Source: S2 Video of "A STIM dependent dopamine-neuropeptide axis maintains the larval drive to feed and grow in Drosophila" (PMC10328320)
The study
The authors study Drosophila melanogaster larvae lacking STIM, a calcium sensor protein of the endoplasmic reticulum, and ask how STIM in neurons relates to larval feeding and growth. One of their feeding measures is the number of mouth hook contractions in 30 s, counted by eye from videos.

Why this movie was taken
It is an example recording for that count, from a STIM null mutant (STIM KO, made by CRISPR-Cas9) 70-74 h after egg laying; other videos show wild-type (Canton-S) larvae and other ages. According to the methods, 1-3 larvae were placed in a drop of 2% yeast solution in a petri dish and filmed on an Olympus MVX10 stereo microscope. Single panel, ordinary light, no fluorescent marker. Scale bar 2.0 mm. The methods give 30 s per recording; the file has 100 frames with no printed clock, so the frame interval, and whether the clip covers the full 30 s, are unsure. No structures are labelled in the frames.

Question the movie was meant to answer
Do the mouth hooks of this larva move, and if so how and how often?

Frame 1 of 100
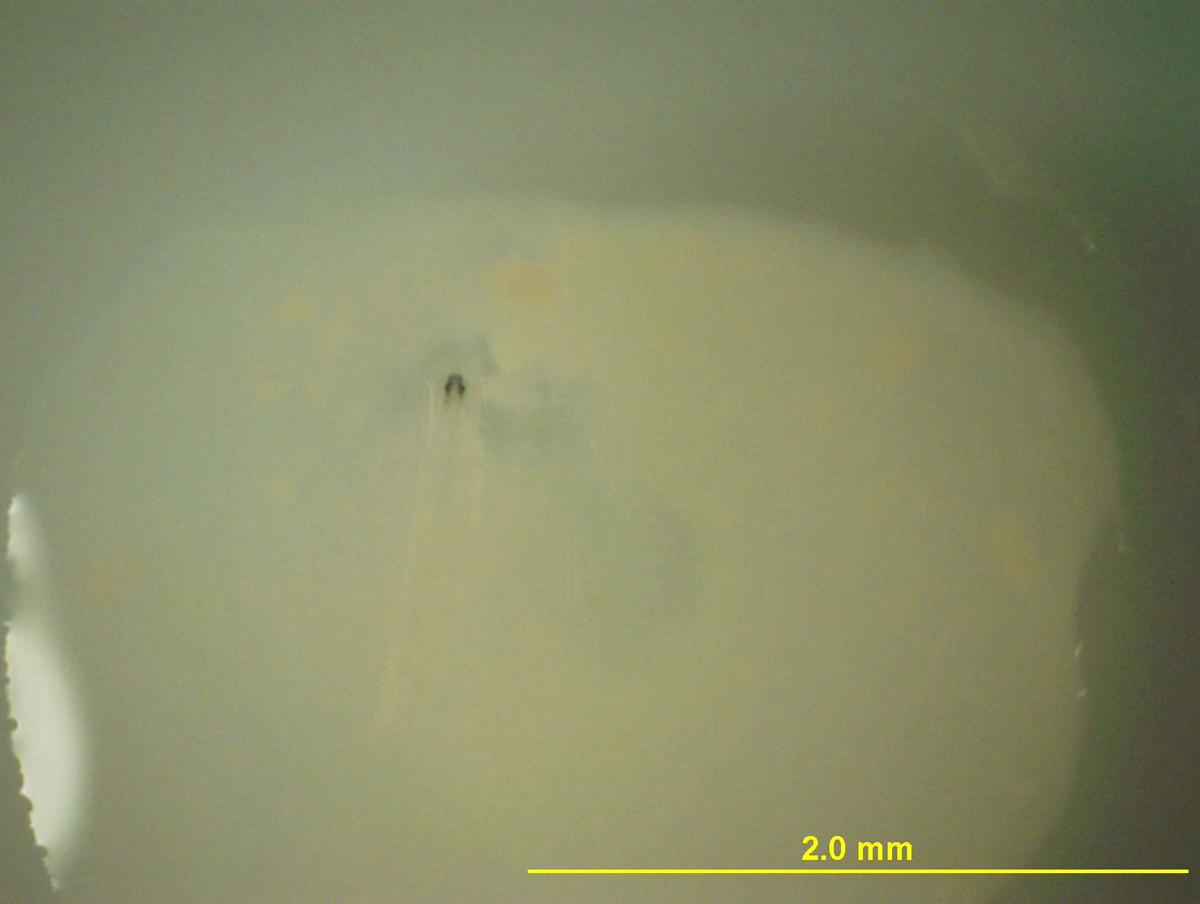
The system is a feeding circuit and the mouthparts it drives. A Drosophila larva eats by rhythmically extending and retracting its mouth hooks, hard tanned cuticle at the front of the cephalopharyngeal skeleton. In larvae generally, motor neurons of the subesophageal zone drive opposing muscles that swing the hooks, while pharyngeal dilator muscles pump in food. STIM senses falling calcium in the endoplasmic reticulum and opens Orai channels in the plasma membrane, so neurons lacking it may have altered excitability or transmitter and peptide release. The recording asks whether this null mutant still produces the feeding rhythm, and how fast.

The larva lies in the yeast drop, its nearly transparent body visible mainly as faint lengthwise lines, probably the tracheal trunks or body margins, traceable for about 1.1 mm behind the head. The tail may be lost in the cloudy suspension, so this is not a safe body length. Its mouthparts stand out because the cuticle is tanned: a dark arch at the front, with two paler arms running backward. The murky patches around the head could be yeast displaced by earlier feeding, or just shading. The skeleton is present and placed to feed, but one still frame cannot say whether the hooks are cycling, paused or immobile.

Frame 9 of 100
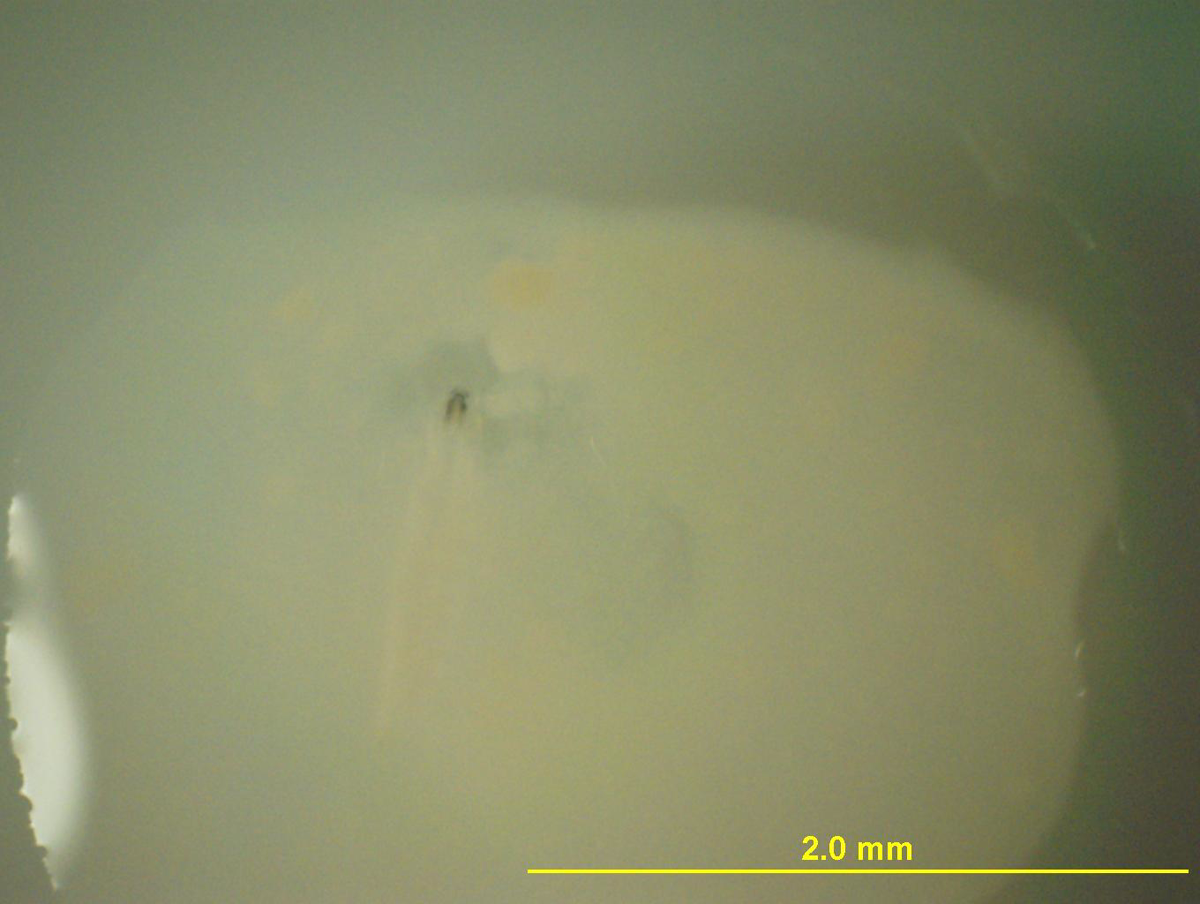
The STIM null larva completes one feeding stroke, so it can still drive the mouth hooms out and back, and it carries the head forward as it does so. The hooks start folded as the blunt arch seen earlier and unfold in one frame interval, standing out as two parallel prongs by frame 3. The whole skeleton then advances about 0.06 mm by frame 5, so the tips end roughly 0.1 mm ahead of where they began. The hooks stay out through frame 6 and are folded again by frame 8. In larvae generally, hook elevators and depressors swing the hooks, while protractors tilt the head through a separate nerve (PMC4529123); their combination probably underlies this stroke.

By frame 9 the mouthpart complex sits about 0.05 mm behind its starting place, so the head retracts too. More of the murky patch shows just ahead of it, but mainly because the transparent head no longer covers that area. A patch that stays put when the head leaves is not the head's own shadow; it is probably yeast thinned by earlier feeding. Swallowing is not visible. One stroke shows the motor output works, but gives no rate while the frame interval is unknown.

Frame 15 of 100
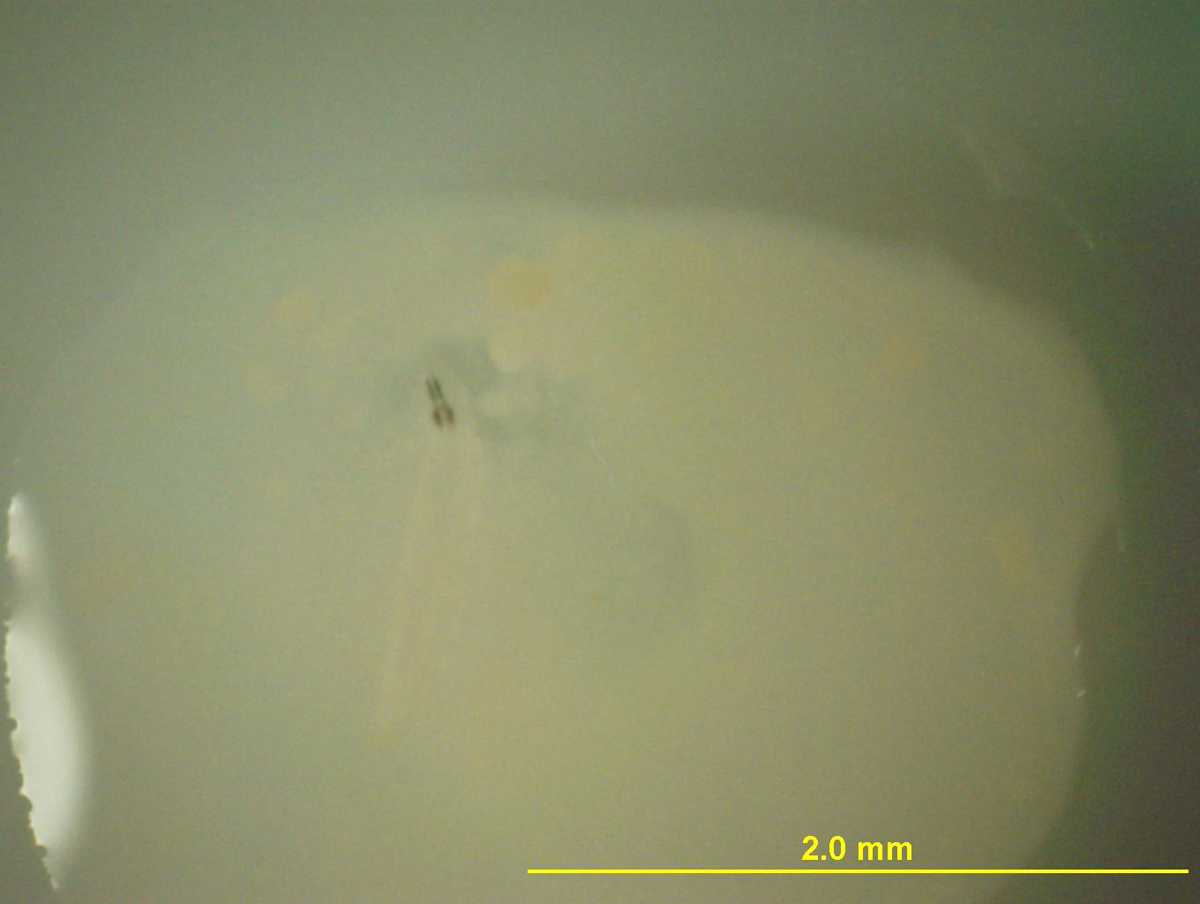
The STIM null larva finishes retracting, pauses, and starts a second stroke, so its feeding circuit can repeat the cycle. From frame 9 to about frame 11 the folded hooks sink roughly another 0.05 mm backward, then stay nearly still through frame 14. By frame 15 they are out again as two prongs, with tips about 0.09 mm farther forward, while the rear of the skeleton has moved only about 0.02 mm. Hook elevation therefore fits within one frame interval and comes before most of the head's reach, while full retraction and rest take several. The visible rear of the body hardly shifts, which favours head-driven feeding over crawling.

The pause probably reflects the time the central rhythm generator takes to bring the hook elevator motor neurons back to firing, although sensory input or a swallow could also prolong it. The new stroke points obliquely, away from the pale clump beside the head, so the larva is probably turning its head to rake another spot. Successive openings are about 12 frames apart, between 3 and 4 s if the 100 frames span 30 s; one interval cannot establish a steady rate or a defect.

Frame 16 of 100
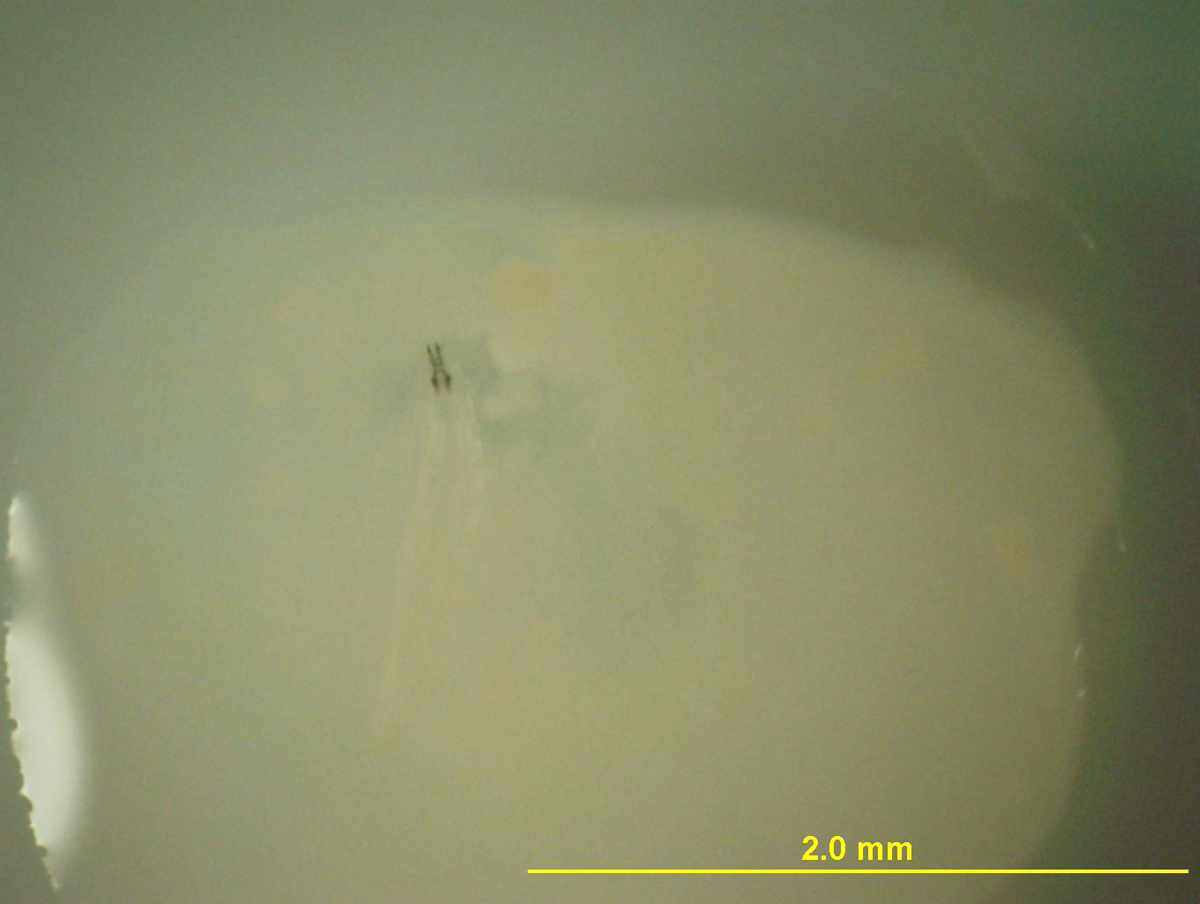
The STIM null larva is now protracting: the whole cephalopharyngeal skeleton advances, rather than the hooks alone swinging out. Its tips and rear end both move about 0.1 mm forward while its visible length stays near 0.15 mm. The reach thus follows the hook elevation of the previous interval. The faint lines just behind the head follow the skeleton forward while the visible rear stays put, so the front of the body is probably extending, pushed by body-wall contraction and internal fluid pressure as well as pulled by protractor muscles.

The skeleton now looks jointed, with two separate tips, a crosspiece and paired dark rear parts. These are probably the mouth hooks, the H-shaped sclerite and the front of the pharyngeal sclerites, so the earlier "prongs" may have included more than hooks. The sharper view may mean slower movement or a head lifted into focus. The reach carries the tips into the murky patch, but raking has yet to follow.

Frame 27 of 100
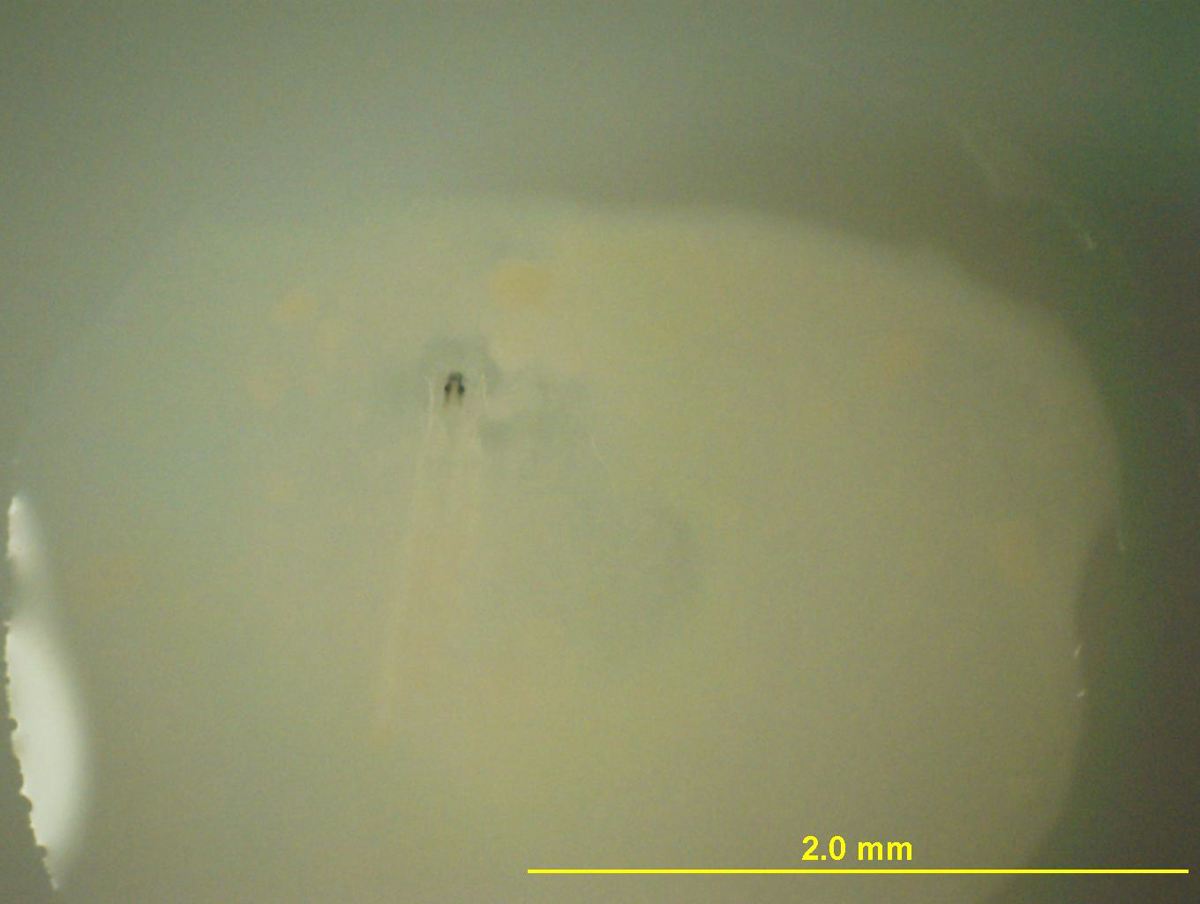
The STIM null larva completes its second stroke and then a full third one, so its circuit sustains repeated cycles but not an even rhythm. The hooks close by frame 18, reopen by frame 20 and close again by frame 25. Openings are therefore 12 and then about 5 frames apart: the long pause did not recur. Feedback from food or swallowing might vary that pause, but so might the mutation.

The third stroke shows the order of actions. The hooks open while the skeleton is drawn back, the skeleton advances nearly 0.1 mm by frame 23, the hooks close at full reach, and by frame 27 the skeleton has retracted about 0.06 mm. This is a raking sequence, yet the murky zone around the head looks no larger than it did at frame 1 with the head in the same place, so two strokes have not visibly cleared more yeast. Pale lines, possibly tracheae, flank the mouthparts, and the skeleton probably slides back between them inside the anterior body, likely by retractor muscles. Three closures are seen so far, a minimum if strokes fall between frames.

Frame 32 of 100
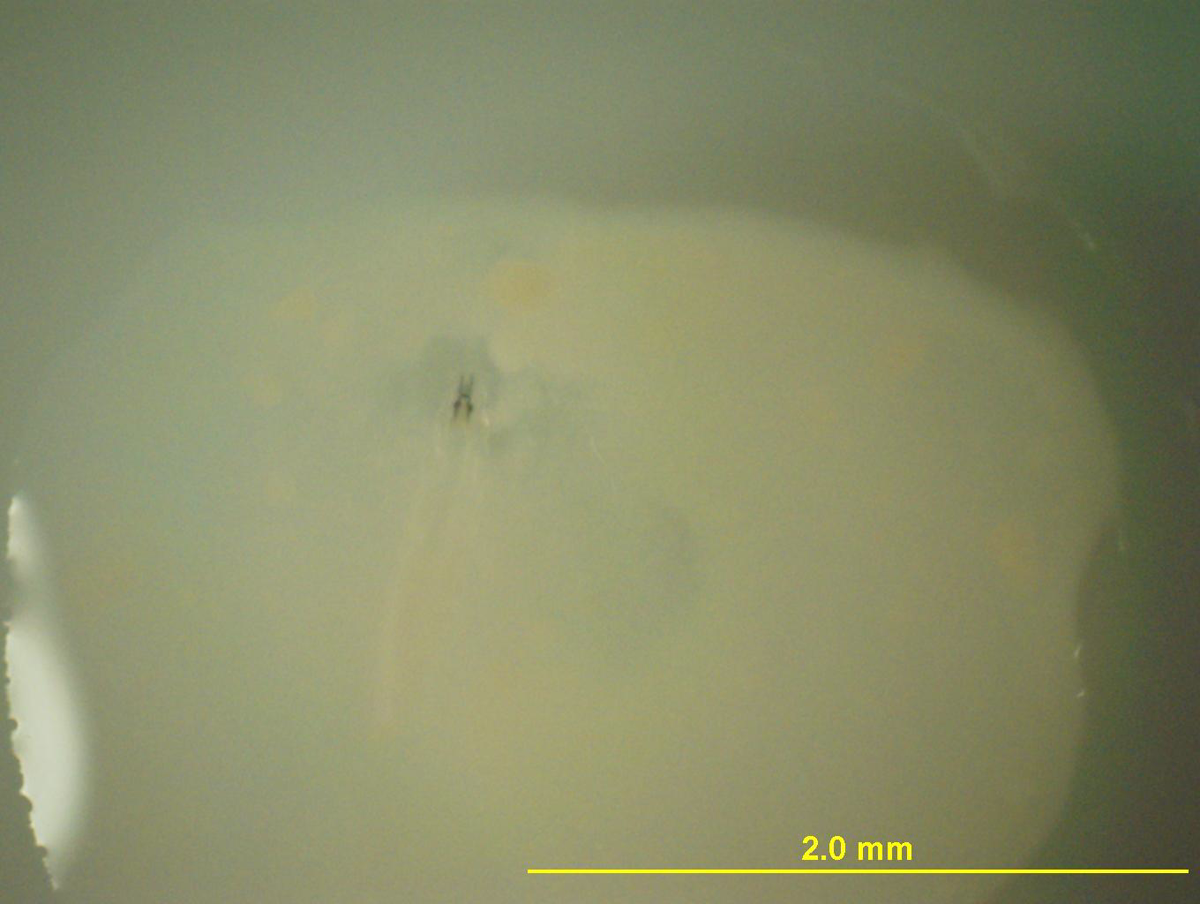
The STIM null larva opens its hooks for a fourth stroke, then pulls its head back with the hooks still out. The hooks unfold from frame 27 to 29, about as gradually as in stroke three. The tips reach farthest at about frame 30, then the skeleton retreats roughly 0.08 mm by frame 32. Opening and retraction can thus overlap, as in stroke three, so the hook elevators and the retractors are probably driven by separate motor pools rather than locked in strict alternation.

The pale flanking lines withdraw too and the visible trunk bows while its rear holds still, so body-wall contraction probably shortens the anterior body, rather than retractors only sliding the skeleton inside it. Openings have come about 12, 5 and 8 frames apart, still irregular. The hooks have not closed, so the count stays at three. The murky patch remains ahead as the head leaves it, which fits cleared yeast better than the head's own shadow, but does not show ingestion.

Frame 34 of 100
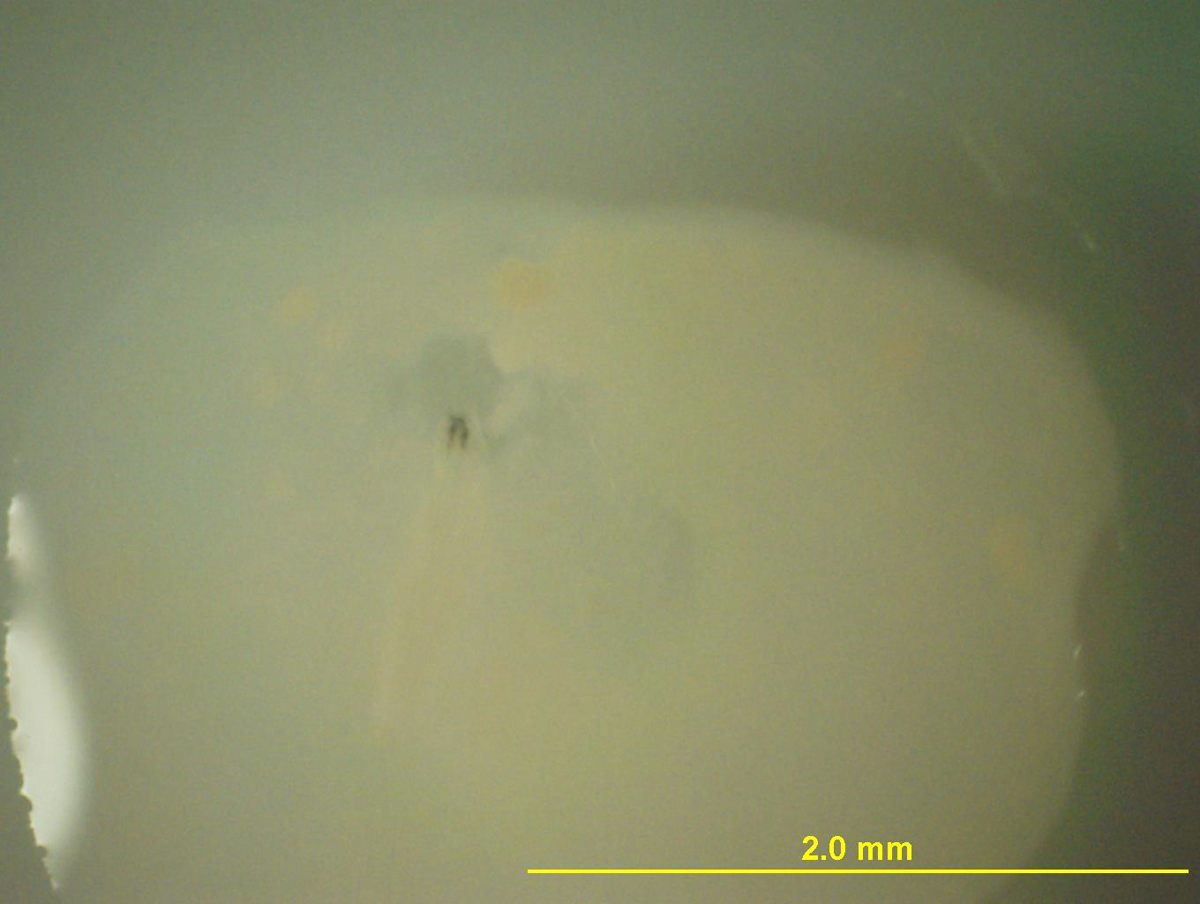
The STIM null larva closes its hooks and completes a fourth stroke, pulling the mouthparts back as it does so. The skeleton's rear end slides back another 0.08 mm or so, while its visible length shrinks from about 0.13 to 0.10 mm. The tips are already shorter at frame 33 and have merged into a blunt arch by frame 34. Seen from above, this shortening probably means the depressor muscles are swinging the hooks downward while retraction continues.

In stroke three, closure came before retraction; here retraction led, so the timing between the two actions seems flexible. Closures by about frames 8, 18, 25 and 34 are roughly 10, 7 and 9 frames apart, less scattered than the openings, so the time spent with the hooks out probably varies as well as the pause. The visible rear of the trunk stays put, and the murky patch remains where the head left it. A pale lobe beside the clump, which lay sideways at frame 27, now trails backward, so the retreating head has probably dragged loose yeast with it. Swallowing is still not visible.

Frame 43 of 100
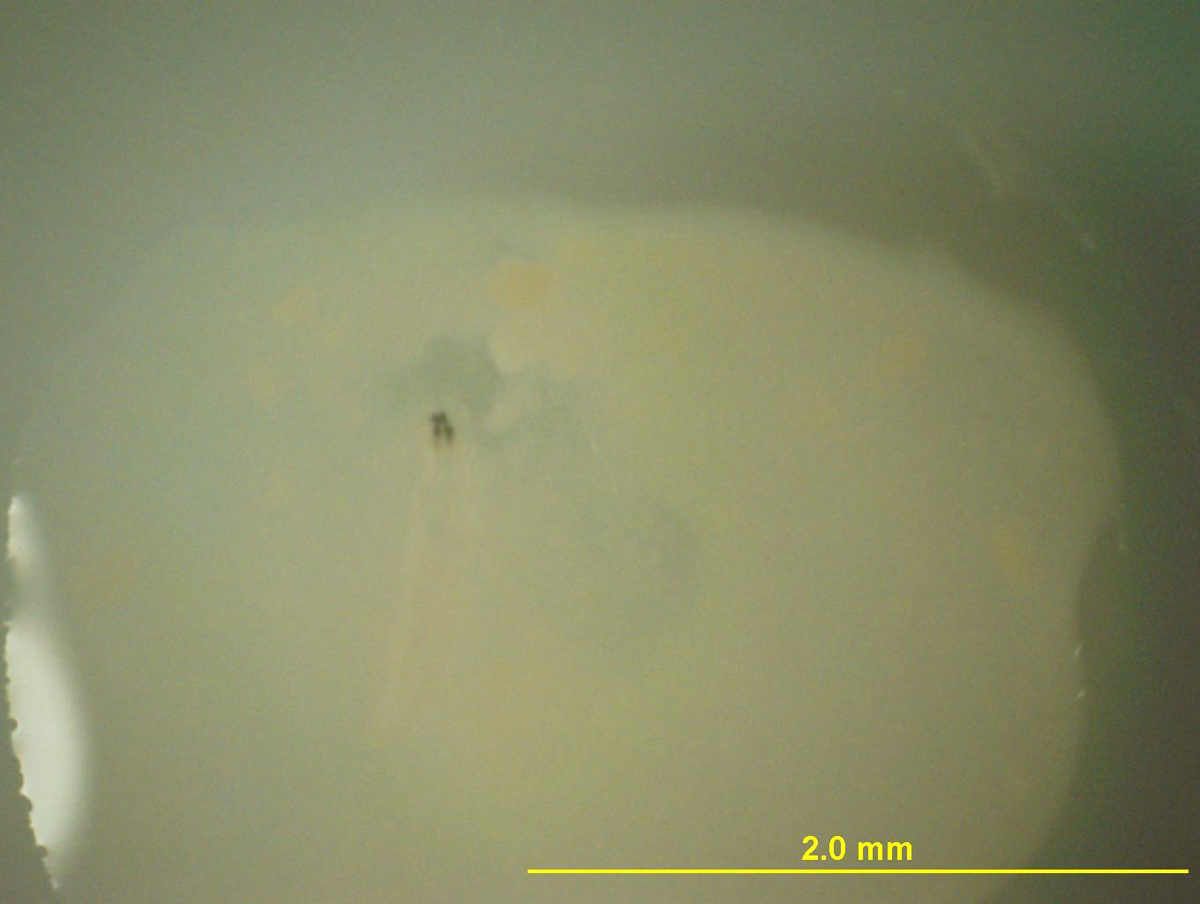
The STIM null larva rests between strokes, then seems to begin a fifth. The hooks finish folding as the skeleton slips back about 0.03 mm more by frame 36, and remain a compact arch through frame 42. No closure is seen, so the count stays at four. If the clip spans 30 s, the rest lasts roughly 2 s; a brief stroke between the frames would be missed.

Early in this rest the skeleton drifts about 0.05 mm sideways, away from the pale clump, and from frame 37 it creeps about 0.04 mm forward, while the rear of the trunk holds still. Body-wall muscles are therefore probably re-aiming and then lengthening the anterior body while the hook muscles are quiet. At frame 43 the arch separates into paired front and rear dark parts, fitting early hook elevation, though a rolled head could look similar.

The long pause has recurred, so this larva strings some strokes closely together and puts rests between others. Whether the rests reflect sensory feedback, swallowing or STIM loss needs the wild-type comparison.

